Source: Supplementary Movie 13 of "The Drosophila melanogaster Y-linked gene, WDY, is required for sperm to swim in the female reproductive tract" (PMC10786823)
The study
The authors use CRISPR mutants of two Y-linked genes, WDY and PRY, and compare mutant and control sperm in the male and female reproductive tracts. Earlier work had found that PRY mutant males have reduced fertility.

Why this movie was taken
It shows sperm from PRY mutant males inside the uterus of a mated female; companion movies show control and WDY sperm in the same organ. Sperm heads carry Protamine-GFP, shown here as white on black; the tails are not labelled. For such recordings, the tract was dissected about 1 h after the start of mating and mounted in PBS with spacers to avoid compressing the tissue. Single panel, no printed clock or scale bar. The films were screen recordings of a fluorescence microscope preview, converted to a constant 60 frames per second; this file has 301 frames, but only about 70 are distinct, so many are repeats. Blurred heads may be out of focus, and the whole tissue could also shift.

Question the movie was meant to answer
What do the heads of PRY mutant sperm do in the uterus over a few seconds: do they change position or not?

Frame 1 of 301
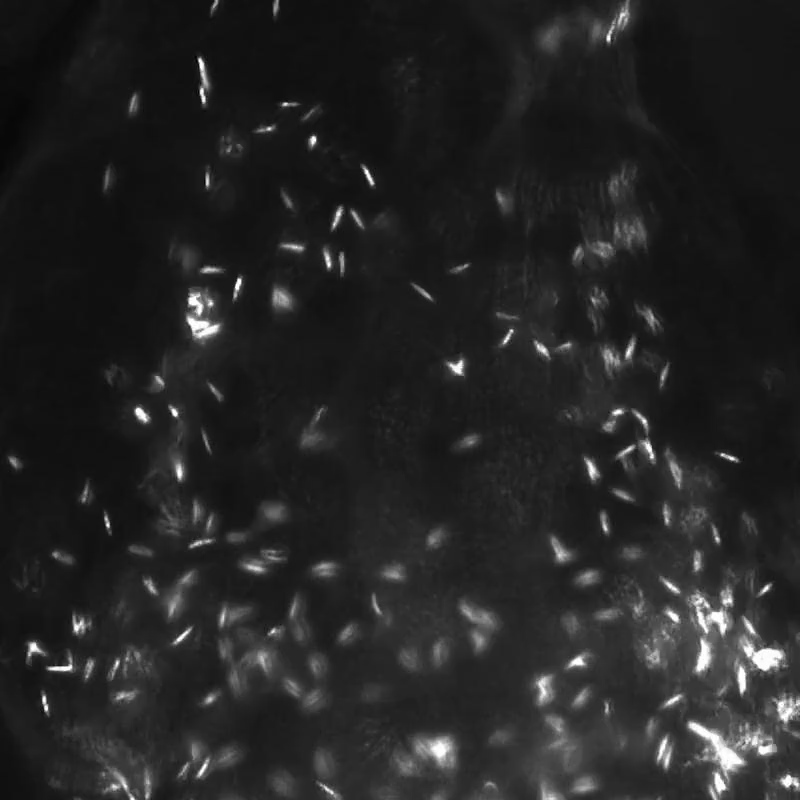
The organ is the uterus of a female mated about an hour earlier, holding sperm from PRY mutant males. Protamine-GFP marks the compact sperm nuclei, so each short needle is one head. Its unlabelled flagellum, nearly 2 mm long in this species, is invisible here. Normally, bending waves along the flagellum move each sperm, while uterine muscle and fluid help carry sperm toward the seminal receptacle and spermathecae, where they are stored. PRY encodes a polycystin-related protein; in other work the polycystin channel Pkd2 (Amo) acts at the sperm tail tip, and without it sperm stay motile but beat and swim more slowly and are not stored (PMC3098850). The test is whether the mutant heads change position over seconds, which indirectly reports what their tails are doing.

The mutant males have clearly transferred sperm: well over a hundred heads are spread through the uterus, crowded into bright clumps on one side and sparse in the centre. The slim, needle-like heads suggest that nuclear condensation and shaping were broadly completed. Neighbouring heads point in many directions, with no common heading toward storage, although orientation alone does not reveal motility. In the narrower region some heads are cut into comb-like stripes, and a fainter banding runs on beside them for several head lengths. The uterine wall is a layer of circular striated muscle (PMC1526757), so these are probably out-of-focus heads seen through that muscle. One frame cannot separate swimming sperm from stationary ones, or from sperm carried by moving tissue.

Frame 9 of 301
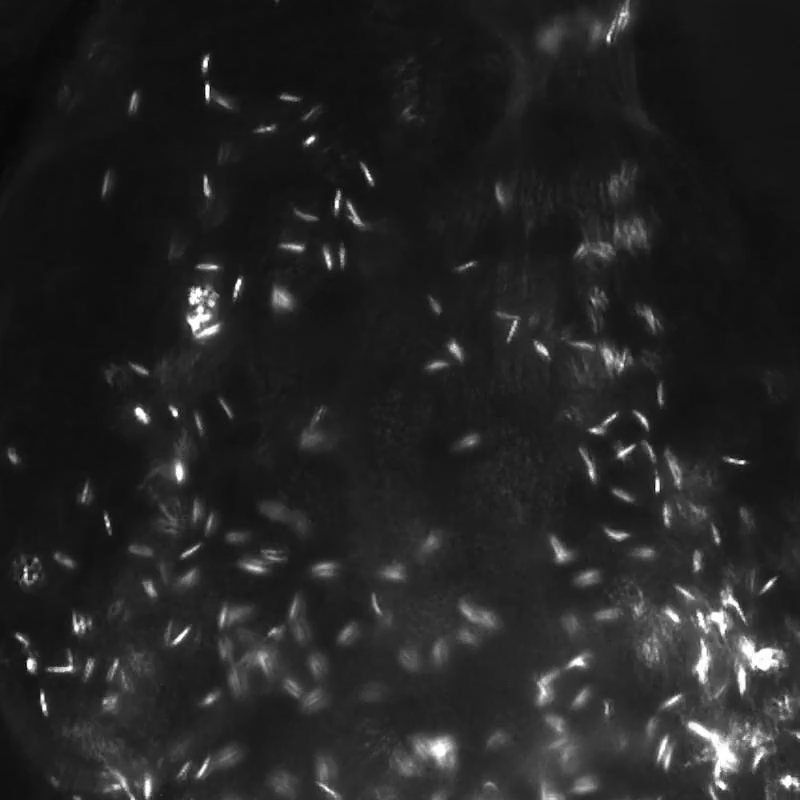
At least some PRY mutant sperm are moving under their own power. Over roughly a tenth of a second of playback, individual heads turn or shift by about half a head length to a full one, each in its own direction, while close neighbours and the tissue outline stay fixed. Whole-tissue drift or uterine contraction would carry neighbours together, so flagellar beating is the likelier cause. One head near the crowded side swings progressively from upright to nearly crosswise and looks curved, as if the unseen tail were bending or levering the nucleus; two overlapping heads in the centre separate.

Most heads hardly change. They may be immotile, tangled among long tails, or between beats. Mutant motility is therefore not abolished, but turning in place is not the same as progress toward storage. The striped heads in the narrower region keep their positions, so striping is not reliable evidence of travel.

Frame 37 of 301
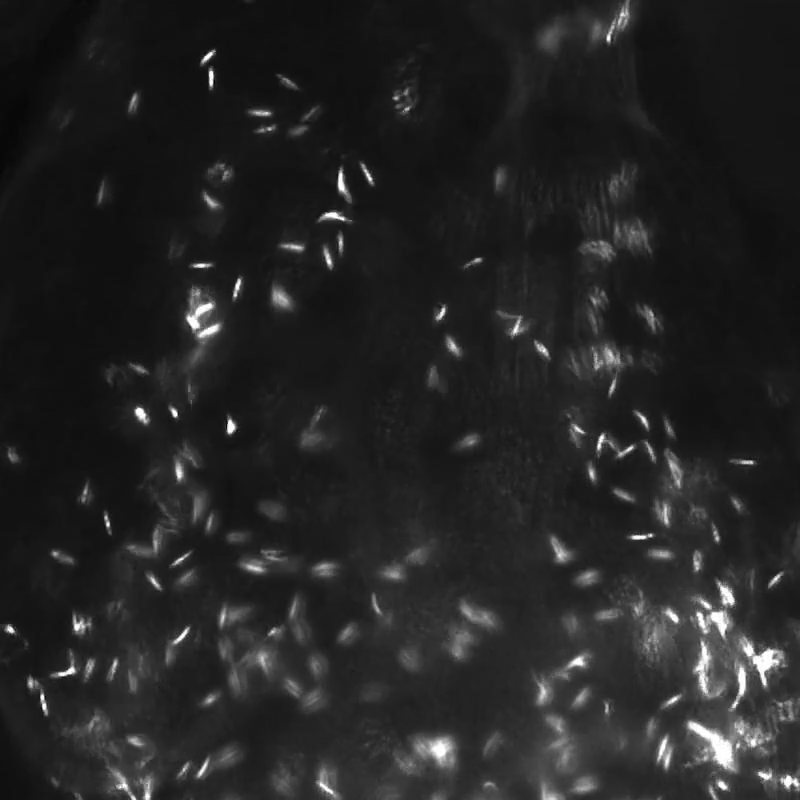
Some PRY mutant sperm now travel as well as turn, so their tails probably generate thrust. Over about half a second of playback, one head in the sparse upper uterus glides more than its own length roughly along its axis. A second slides lengthwise into a neighbour and ends up bowed, as though pushed or levered from behind. Another beside the crowded side straightens crosswise and shifts by about a head length. Individual paths differ and the uterine outline holds still, which again argues against tissue drift.

Sperm also move in depth: one central head rotates and blurs out of focus, while another shrinks to a bright spot, probably tipping end-on. Speckled patches fade in one place and appear in another, so they may be heads tilted or out of focus rather than fixed debris.

Many heads, including the striped ones, still barely move. Motility is uneven, and these short paths show no shared course toward storage.

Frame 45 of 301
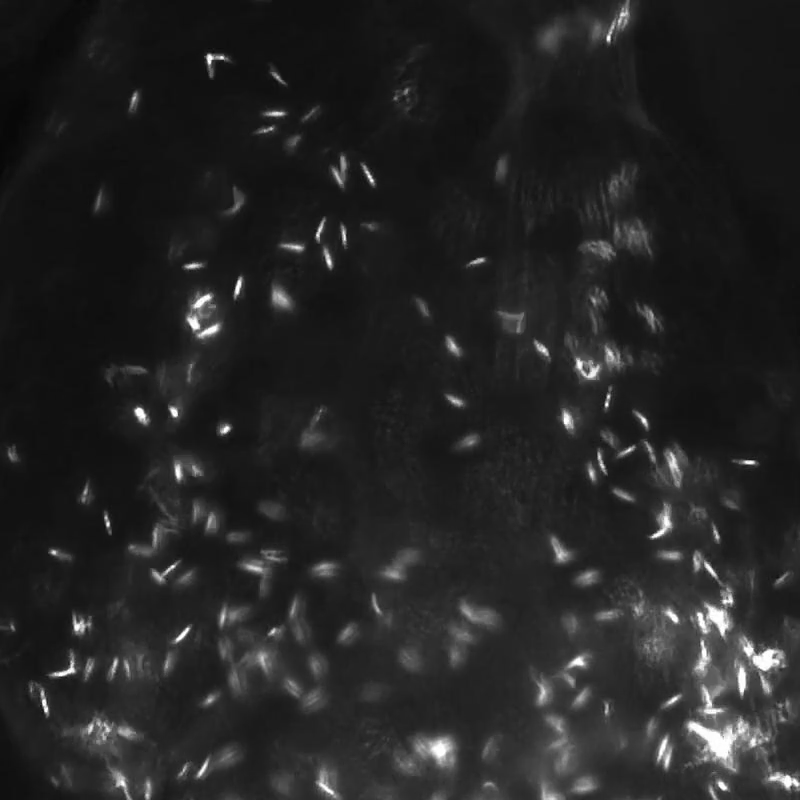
Motile PRY mutant sperm keep turning and gliding, and one leaves the dense mass. Beside the crowded side, a head slides out of the clump along its own axis by about a head length, so at least this sperm is not permanently trapped among its neighbours. Nearby, a crosswise head glides into an upright one until the pair forms a hook. On the opposite side, one head travels about a head length while swinging toward upright, and another pivots over a stationary partner. In the centre, a blurred head shifts and sharpens, moving toward the focal plane. These separate courses beside unmoving heads fit individual flagellar thrust better than flow or contraction.

The bowed head I described earlier separates into two, so overlap exaggerated its bend; yet one of the two stays arched for a moment before straightening. On the opposite side, the lone swinging head also bows into an arc. The needle-shaped nucleus may therefore really bend as the tail steers it, unless turning during the exposure smeared it.

The striped heads mostly hold still, although a bright V appears among them. Most sperm still barely move, and no shared direction emerges.

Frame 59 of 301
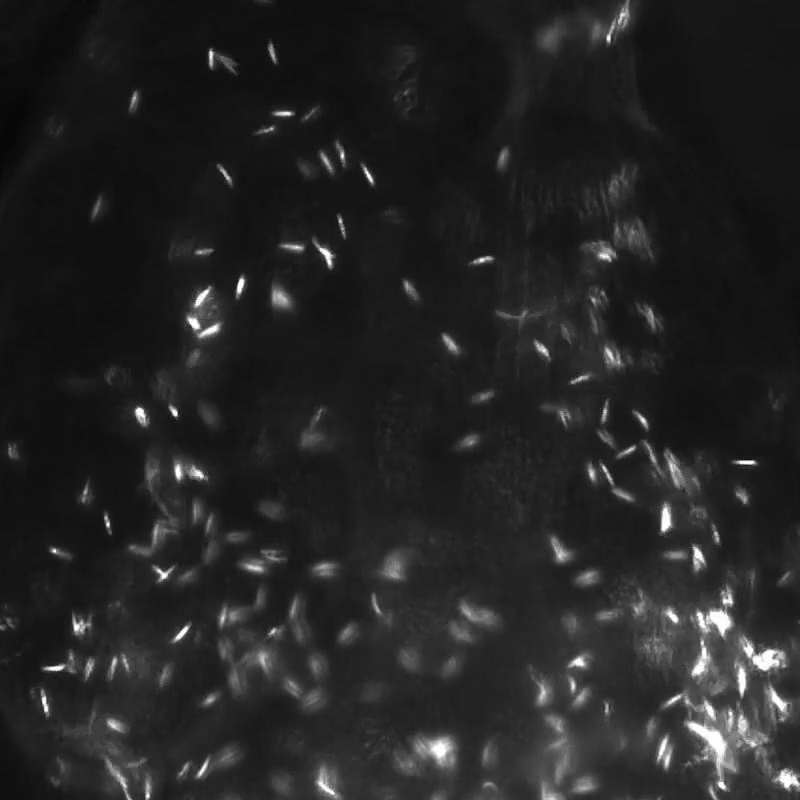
The motile minority of PRY mutant sperm keep gliding and pivoting, and the head that left the dense mass carries on along the same line until it overlaps an upright neighbour. That continued course suggests sustained thrust from its tail rather than a passive twitch. Nearby, the crosswise head of the hook swings alongside its partner, so the two now look like one upright spindle. The bright V among the striped heads gives way to a single oblique head, so it was probably a moving sperm blended with another position or overlapping a neighbour.

In the sparse upper uterus, one head advances while turning upright, another moves and straightens, and a third slides lengthwise onto a partner. One bright, probably end-on head shifts and blurs as it leaves focus.

Stationary heads sit close beside these movers, including most of a ring-like cluster, and the uterine outline holds. Movement remains individual, with no shared heading toward storage.

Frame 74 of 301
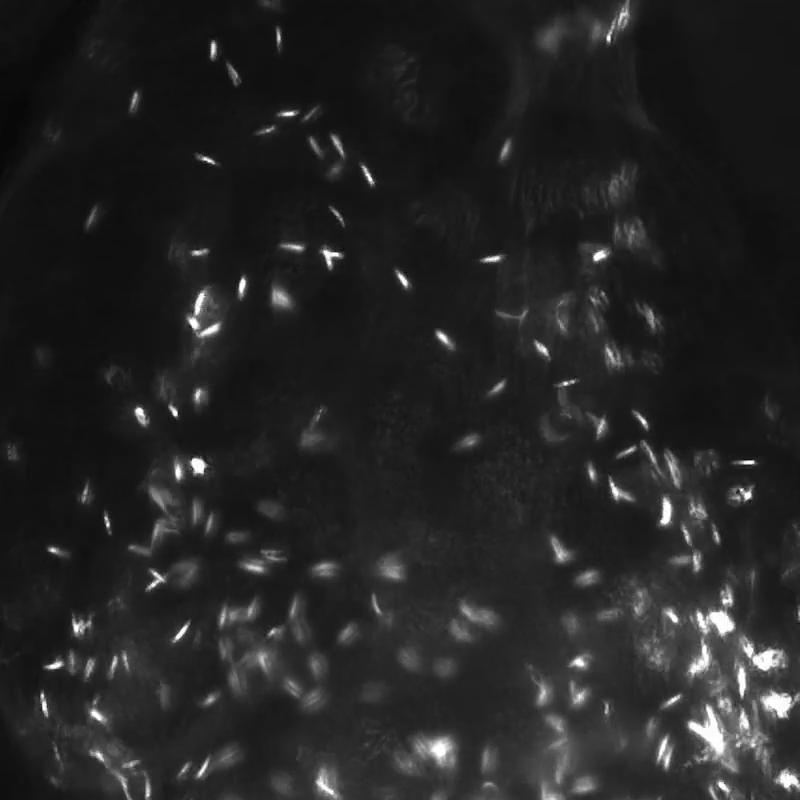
The motile PRY mutant sperm keep swimming, and touching a neighbour does not stop them. Beside the dense mass, an overlapping pair separates over about a quarter second of playback as one head slides out lengthwise past its partner. A few head lengths away, the opposite happens: one head glides down onto an oblique neighbour until they form a V. Such brief encounters suggest that heads slide over or under one another rather than sticking.

In the sparse upper uterus, one head moves steadily by about its own length while turning crosswise, and two others slide apart. Several heads between there and the centre shift less, in differing directions. Faint arcs appear near the striped heads, perhaps from nuclei pivoting out of focus during exposure. Another head becomes a bright spot, probably tipping end-on.

The ring-like cluster and most heads lower in the uterus stay put. The mutant population still contains both active and nearly stationary sperm, with no collective advance.

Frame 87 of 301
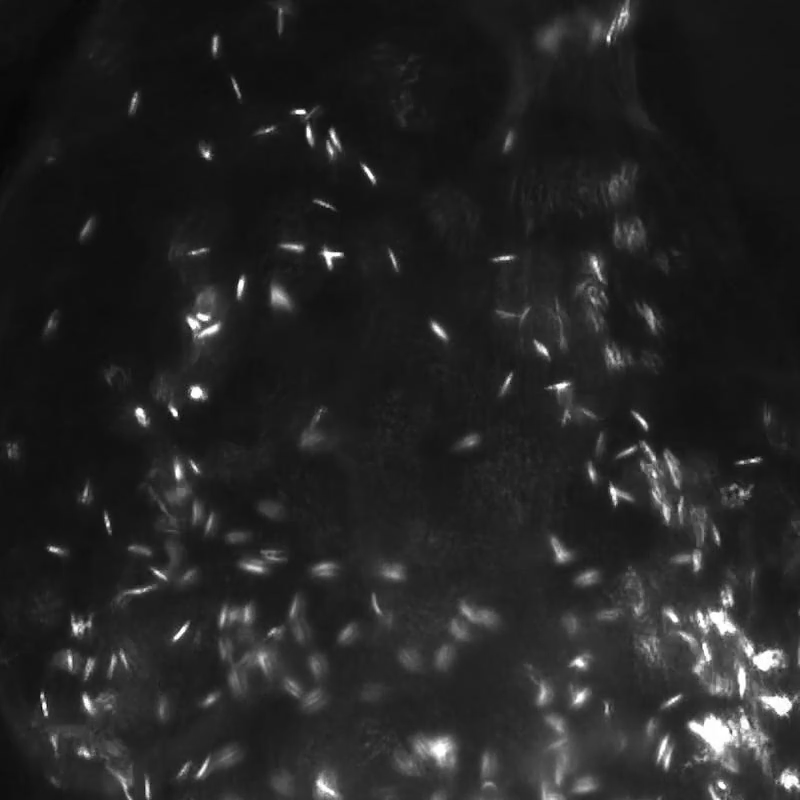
The motile PRY mutant sperm keep swimming, still on separate courses. Near the outer wall on the sparser side, a dim head glides upward by more than its own length and comes into focus, while another slides the opposite way along its axis. Neighbours travelling in opposite directions are hard to explain by fluid flow or uterine contraction, so flagellar thrust remains the better reading. In the sparse upper uterus, three heads converge, another moves while turning crosswise, and one contracts to a bright, probably tilted point.

The earlier arc below the striped heads gives way to discrete short heads, which supports a pivoting nucleus smeared during capture or frame blending. Beside the dense mass, a bright upright head breaks up into a chain of thinner oblique ones, probably overlapping sperm sliding apart. The ring-like cluster is not wholly static, as I suggested: its upright head shifts out of position while the other members stay.

Most heads lower in the uterus still hold still.

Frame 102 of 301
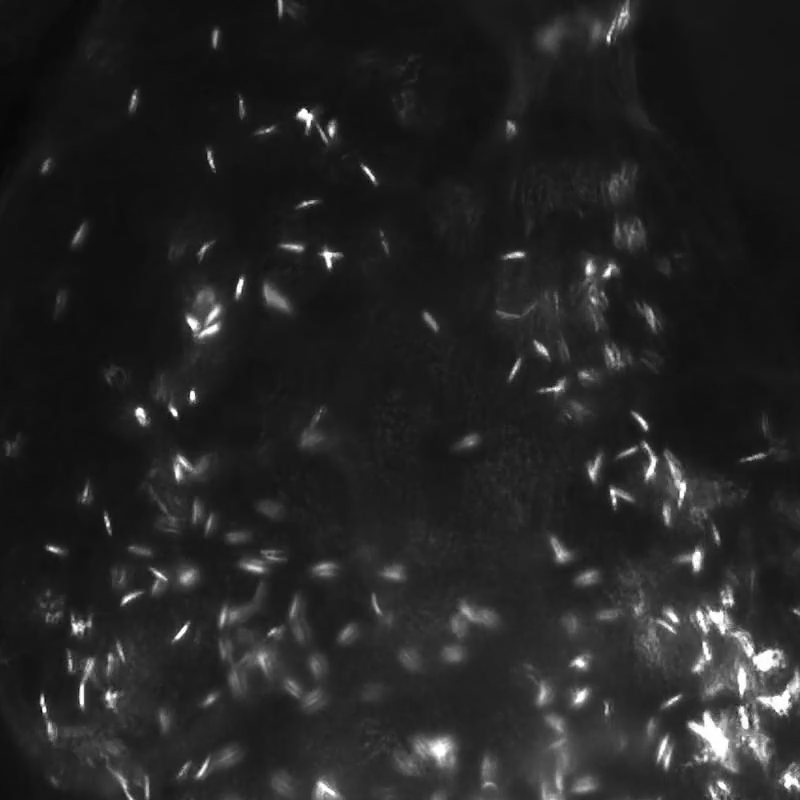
The motile PRY mutant sperm keep turning and gliding, and one has now come a long way. A head that began beside the striped wall has climbed steadily since the first frame, about three and a half head lengths in 1.7 s of playback, and reaches the edge of the narrow neck. There it shortens, probably because it tips or begins to turn. One steady course over so many head lengths is what sustained tail thrust would give.

Heads also roll in depth. In the sparse upper uterus, the head that had shrunk to a bright point lengthens back into a needle and shifts downward, which supports the earlier reading that it was tipped end-on. Nearby, one head reverses its tilt while moving sideways, and two of the converging heads now overlap.

Beside the dense mass, the chain of thin heads opens into separate needles with gaps between them, so these sperm were crowded or overlapping rather than bound together. A speckled patch beside them fades into haze, probably as a nucleus leaves focus. In the ring-like cluster, one head swings from crosswise to oblique while its partners stay put.

A cross-shaped pair near the centre and most lower heads hold their positions, as does the uterine outline, and no shared advance toward storage appears.

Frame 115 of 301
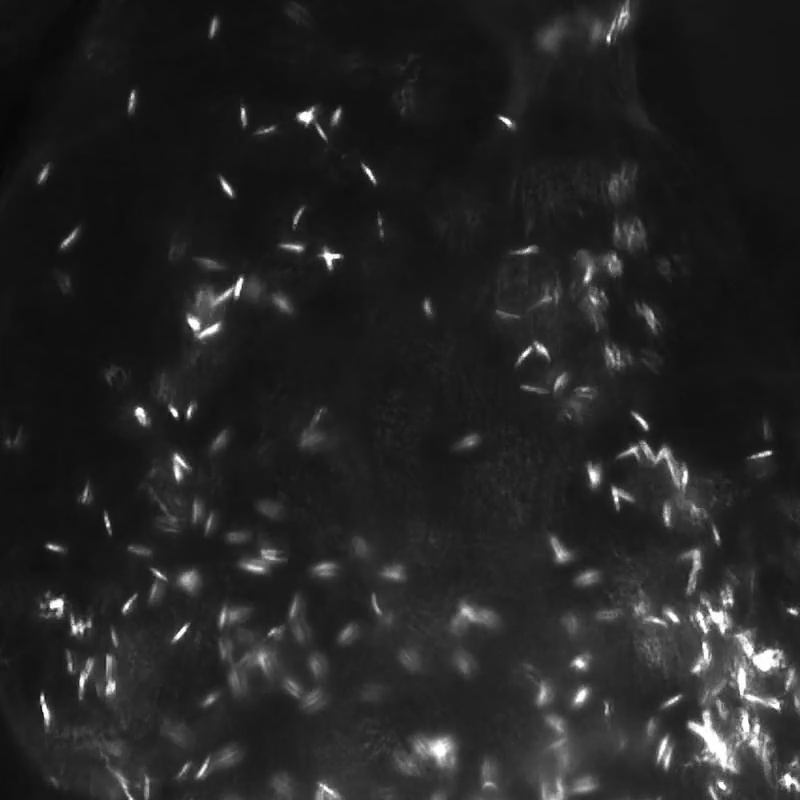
Motile PRY mutant sperm go on swimming singly, and the one that climbed to the narrow neck now turns aside there. Its shortened head lengthens again into a needle lying obliquely across its former upward course, so it has changed heading at the wall rather than passing into the neck. Contact with the wall may have deflected it.

The ring-like cluster now looks like a chance grouping, not sperm bound together. Its oblique head slides out lengthwise by about a head length and meets a neighbour end to end, while two partners at the base stay put. Beside the dense mass, an upright head slips down past its crosswise partner to leave a hook, and inside the mass a broad bright patch resolves into a distinct crosswise needle, so some of its sperm can shift too.

In the sparse upper uterus, one head advances by about its length and another swings from crosswise to upright. Two heads below the striped ones pivot into an inverted V.

The cross-shaped pair, most lower heads and the uterine outline stay fixed, favouring individual tail beating over tissue drift. Local repositioning persists without a common heading.

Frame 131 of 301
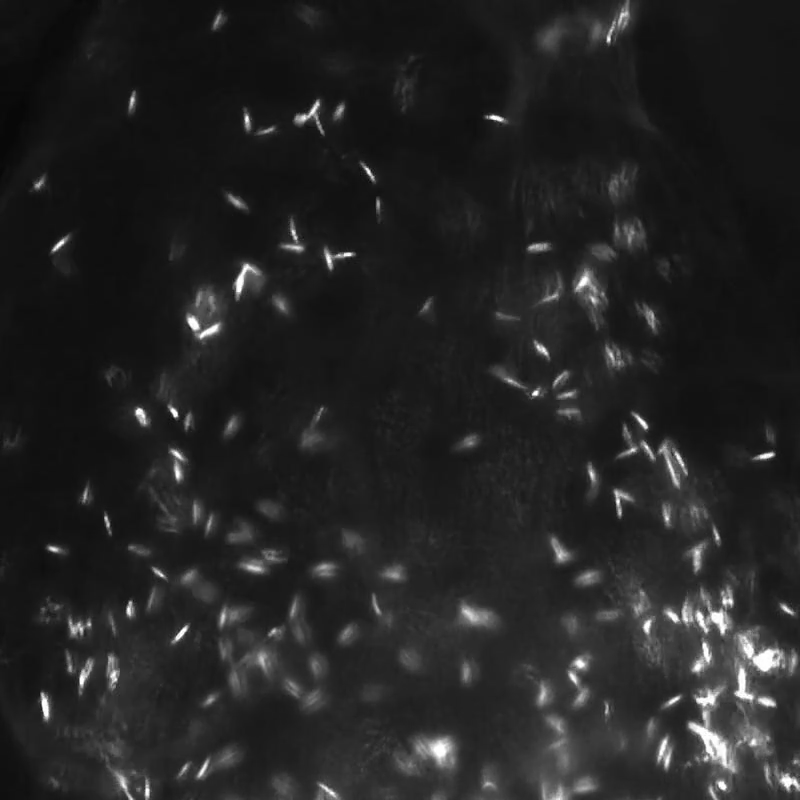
Motile PRY mutant sperm keep swimming, and heads that seemed parked can start to move. The cross-shaped pair near the centre, which I had called fixed, becomes a T as its crosswise head slides out lengthwise past the upright one. A still head is therefore not necessarily immotile; it may be between active bouts or briefly held by tangled tails.

Beside the dense mass, a zigzag of joined heads resolves into separate needles, again suggesting overlap rather than binding, while the hook below shortens into a T. The inverted V below the striped heads breaks up, leaving an oblique head, and a needle and bright point appear lower down. The head near the narrow neck swings crosswise and moves about half its length away from the neck.

In the ring-like cluster, the upper heads open into an inverted V while the two at the base stay put. Most lower heads and the uterine outline also hold, so independent tail beating remains the likeliest cause, without shared progress toward storage.

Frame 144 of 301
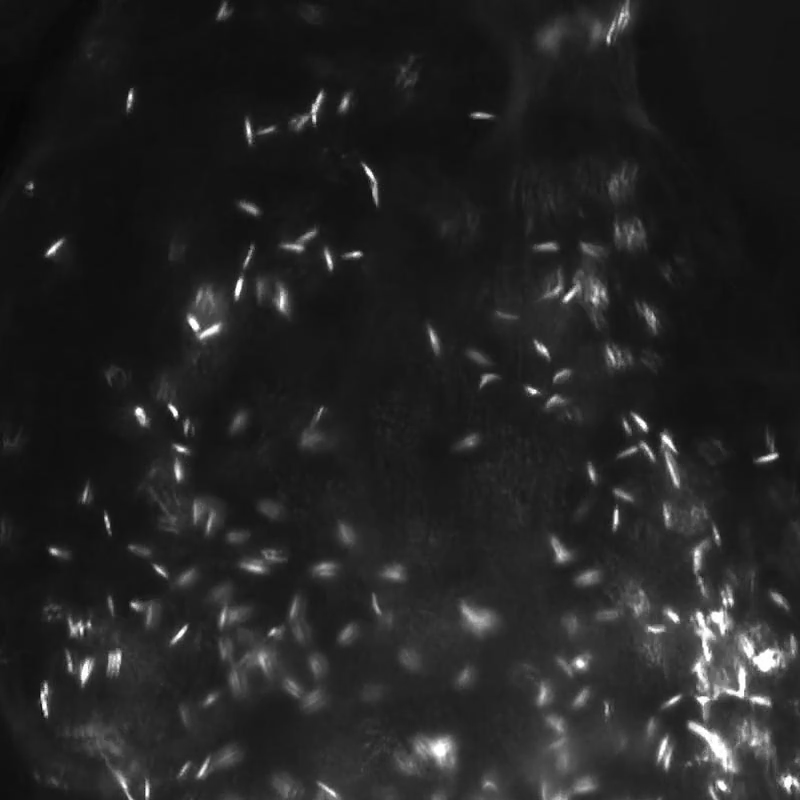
Motile PRY mutant sperm keep sliding and turning, and one probably reverses its course. In the centre, the head that had been gliding toward the upper uterus has tipped and blurred; from the same spot a head now sharpens and glides back down by more than its own length. One sperm turning round is the simplest reading, although a second sperm crossing there cannot be excluded. The head near the narrow neck continues away from it by about half a length. Neither path shows which end leads: sperm with labelled tails almost all swam tail-first in the female tract (220 of 222; PMC3098850), but the tails are unseen here.

Temporary contacts keep dissolving. The inverted V above the ring-like cluster opens into two needles nearly end to end, while the base pair stays put. Beside the dense mass, another inverted V separates as its upright head slips down, and heads inside the mass regroup into a chain. In the sparse upper uterus, two heads instead close up end to end, and near the outer wall one shrinks to a point, probably tipping end-on.

Most lower heads and the uterine outline hold, so individual tail beating still fits best, without collective progress.

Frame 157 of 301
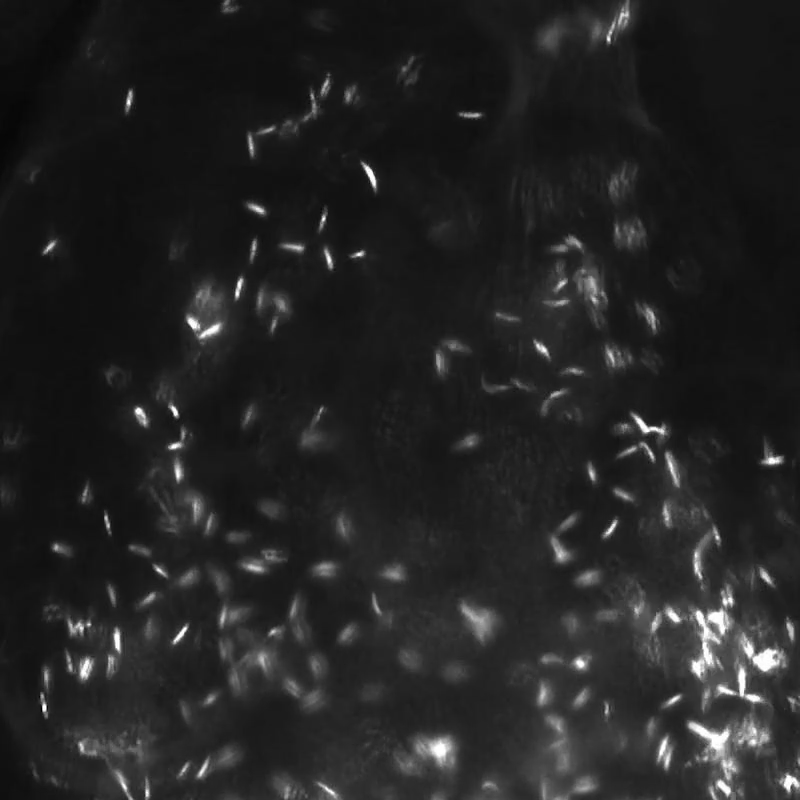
Motile PRY mutant sperm keep both gliding and pivoting, and some glides persist in one direction. The head near the narrow neck moves another half length away from it, as in the last two intervals, so its tail is probably giving sustained thrust rather than isolated twitches. In the centre, an upright head slides down while a dim neighbour shifts the opposite way until they form a hook, which a shared current would not readily produce.

Other heads mainly turn. Beside the dense mass, one swings from crosswise through oblique to nearly upright with little net travel, perhaps because bending waves turn the nucleus while the long tail is held or tangled.

Contacts continue to change: the end-to-end pair in the sparse upper uterus shortens, probably as one head slides over the other, while a nearby overlapping pair separates. The bright point by the outer wall fades, probably leaving focus. The ring-like cluster's base pair, many lower heads and the uterine outline hold, and no common heading emerges.

